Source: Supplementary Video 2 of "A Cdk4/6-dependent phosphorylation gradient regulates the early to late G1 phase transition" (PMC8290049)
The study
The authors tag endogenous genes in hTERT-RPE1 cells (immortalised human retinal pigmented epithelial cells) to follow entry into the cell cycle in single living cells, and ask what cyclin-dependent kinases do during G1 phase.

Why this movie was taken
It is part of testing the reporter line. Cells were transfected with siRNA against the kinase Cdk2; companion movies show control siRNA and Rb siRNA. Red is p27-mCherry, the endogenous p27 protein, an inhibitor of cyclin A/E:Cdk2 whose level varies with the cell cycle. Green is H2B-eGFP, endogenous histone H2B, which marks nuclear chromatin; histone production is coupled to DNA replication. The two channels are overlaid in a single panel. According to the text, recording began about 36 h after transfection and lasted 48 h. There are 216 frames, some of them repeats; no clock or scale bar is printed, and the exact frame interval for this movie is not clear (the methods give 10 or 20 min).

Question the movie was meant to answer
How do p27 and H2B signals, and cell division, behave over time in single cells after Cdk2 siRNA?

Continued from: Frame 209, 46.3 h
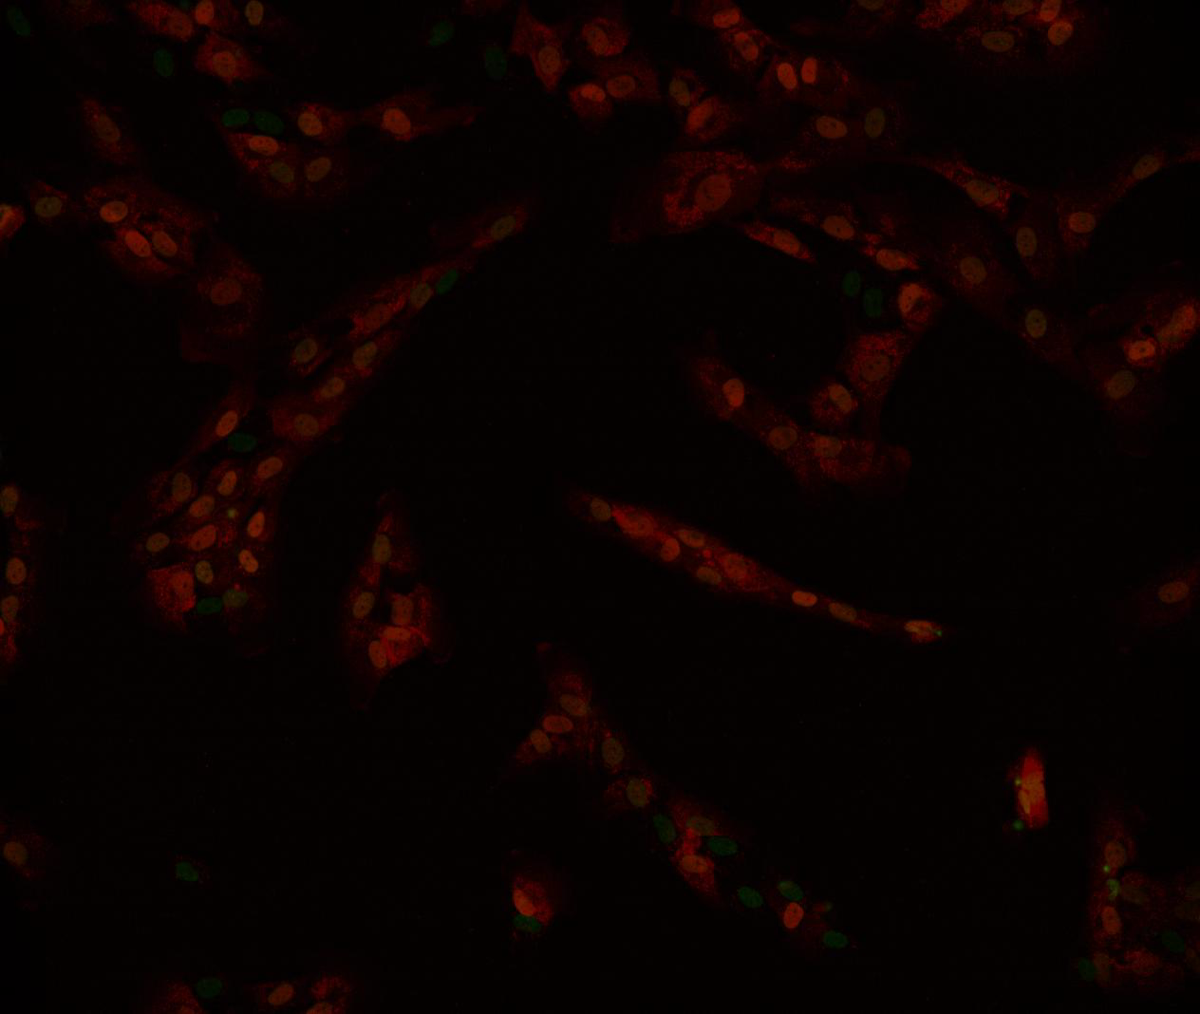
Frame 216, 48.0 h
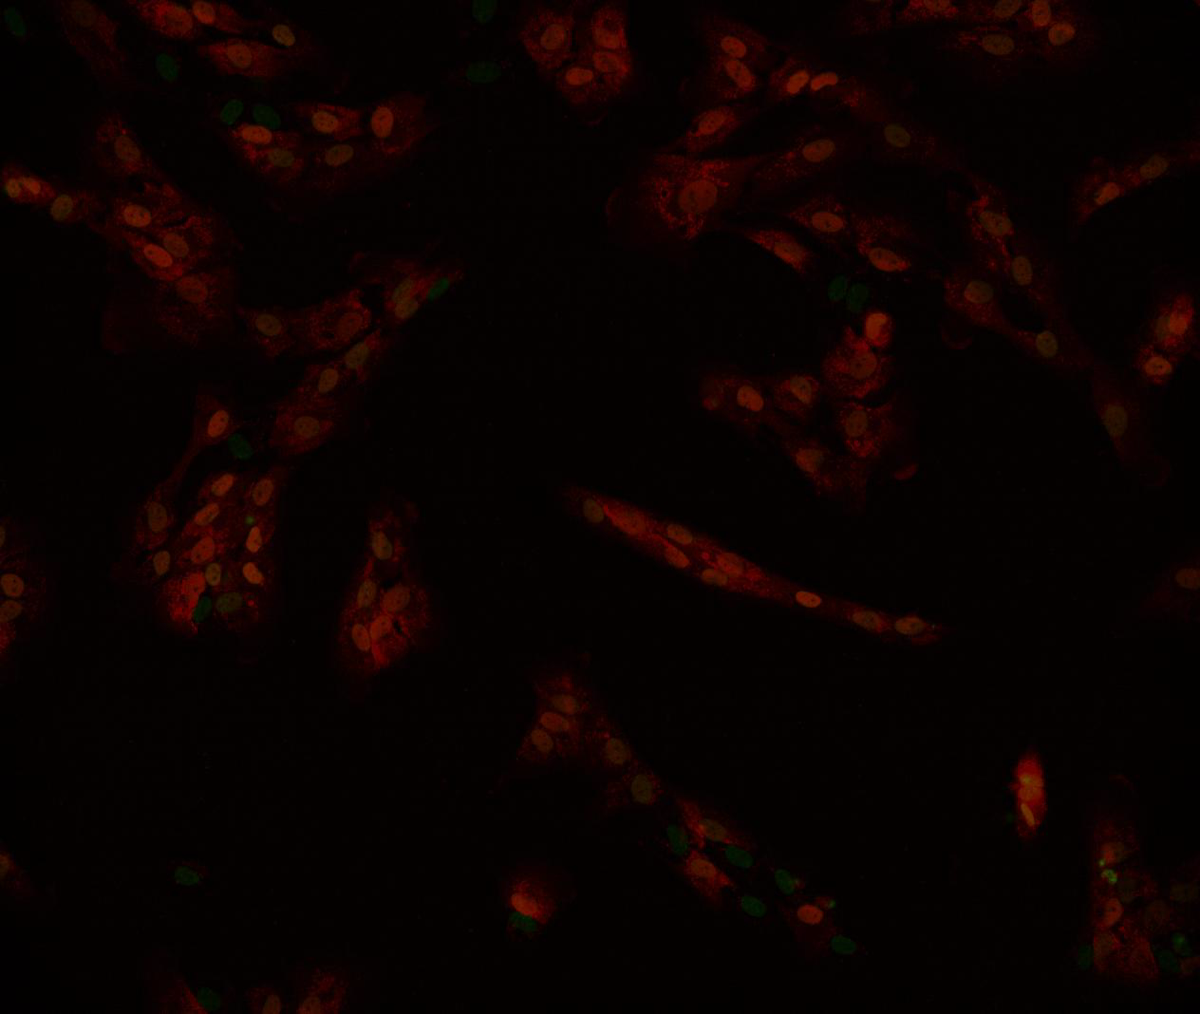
The survivors finish the recording p27-positive, motile and undivided: I see no mitosis or convincing p27 clearance, so their state still fits a G1-like or quiescent hold with contractile remodelling of contacts. In the arc, six p27-bearing nuclei persist while the lower cells draw upward into a compact group, and the broad front narrows to small ruffles.

To its right, a pair loses its link to the chain by about 47.3 h and shortens, probably through recoil. A dim-p27 neighbour keeps extending into open space, as expected if its flattened body thins the signal. The left file's tip withdraws from about 47.3 h as its lower cells contact the upper-left group. The H2B body on the compact short file fades from about 46.8 h, through clearance, loss of focus or detachment.

Early mitoses gave way to p27-positive persistence and some death. Control siRNA cells are still dividing with low p27 at this point, in a far denser field, so the arrest is most simply due to the Cdk2 siRNA; knockdown itself is not measured here.

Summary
In a cycling RPE1 cell, Cdk activity helps drive p27 destruction as S phase begins, H2B builds up during DNA replication, and mitosis shares the chromatin before p27 returns in G1 (known from other work; PMC10318019, PMC4802413). At 0 h the Cdk2 siRNA population was mixed, with p27-rich nuclei, H2B-rich nuclei and many in between. Nuclei rose from about 80 to about 150 by 22 h, and the median nuclear p27 roughly doubled. At least 11, 8, 10 and 4 divisions occurred in successive six-hour blocks to 24 h, then one at 28.6-29.0 h and none that I found later. Daughters kept or slowly regained p27 over several hours. The intermediate, S/G2-like p27 levels emptied out, leaving p27-rich cells and about 20 H2B-only ones. The p27-rich cells migrated, more slowly with time, into contractile files and clusters. Cells of both kinds condensed and died from about 25 h, including three sites almost together at 44.2 h, and nuclei fell to about 130. The simplest reading is that cells already past S-phase entry finished their cycle, then their daughters stalled in a G1-like or quiescent hold.

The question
After Cdk2 siRNA, division stops while p27 climbs. In the control siRNA movie, nuclei rise roughly tenfold (about 40 to 410), mitoses continue to the last frame and median p27 stays flat; Rb siRNA cells also keep multiplying with low p27. The same tracking test finds 30 control cells losing more than 60% of nuclear p27 within 60 frames and none after Cdk2 siRNA, with more cell-frames followed there. Crowding, imaging light or transfection in general are therefore poor explanations, because the control grew denser. A few p27-rich nuclei dimmed to about half over some 20-30 h without gaining H2B or dividing. The movie does not show knockdown, off-target effects or DNA replication, and a low rate of entry with residual Cdk2 cannot be excluded. The frame interval is uncertain, so hours are approximate.

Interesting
First, about 20 H2B-bearing nuclei never gain visible p27. One lineage was followed from 3.6 to 48 h, through a division at 9.6 h, with no nuclear p27 throughout. Cells truly in S or G2 should have moved on, so I favour a missing or silent reporter, with fairly high confidence. H2B-only cells also stopped dividing after about 20 h, so the arrest is not confined to cells showing p27. p27 immunostaining and genotyping of sorted cells would test this.

Second, p27-mCherry becomes more cytoplasmic: the ratio of signal around the nucleus to that inside rises from about 0.2 to 0.45 by 48 h, but stays near 0.2 in the control. H2B-only cells show only faint granules, which argues against autofluorescence as the main source. p27 export, mCherry surviving in lysosomes (mCherry can be released from a lysosomal fusion protein, PMC3931630) and thicker, contracted cells remain possible. p27 and LAMP1 staining would separate these.

Third, apart from the H2B-only group, most dividing cells carried visible low or moderate p27, including clear cases at 1.7, 5.3, 20.9 and 28.6 h, whereas I saw no strongly p27-rich cell divide. Residual p27 seems tolerated in mitosis, or the tag outlasts functional p27. A replication marker such as PCNA would show when each mother passed S phase.

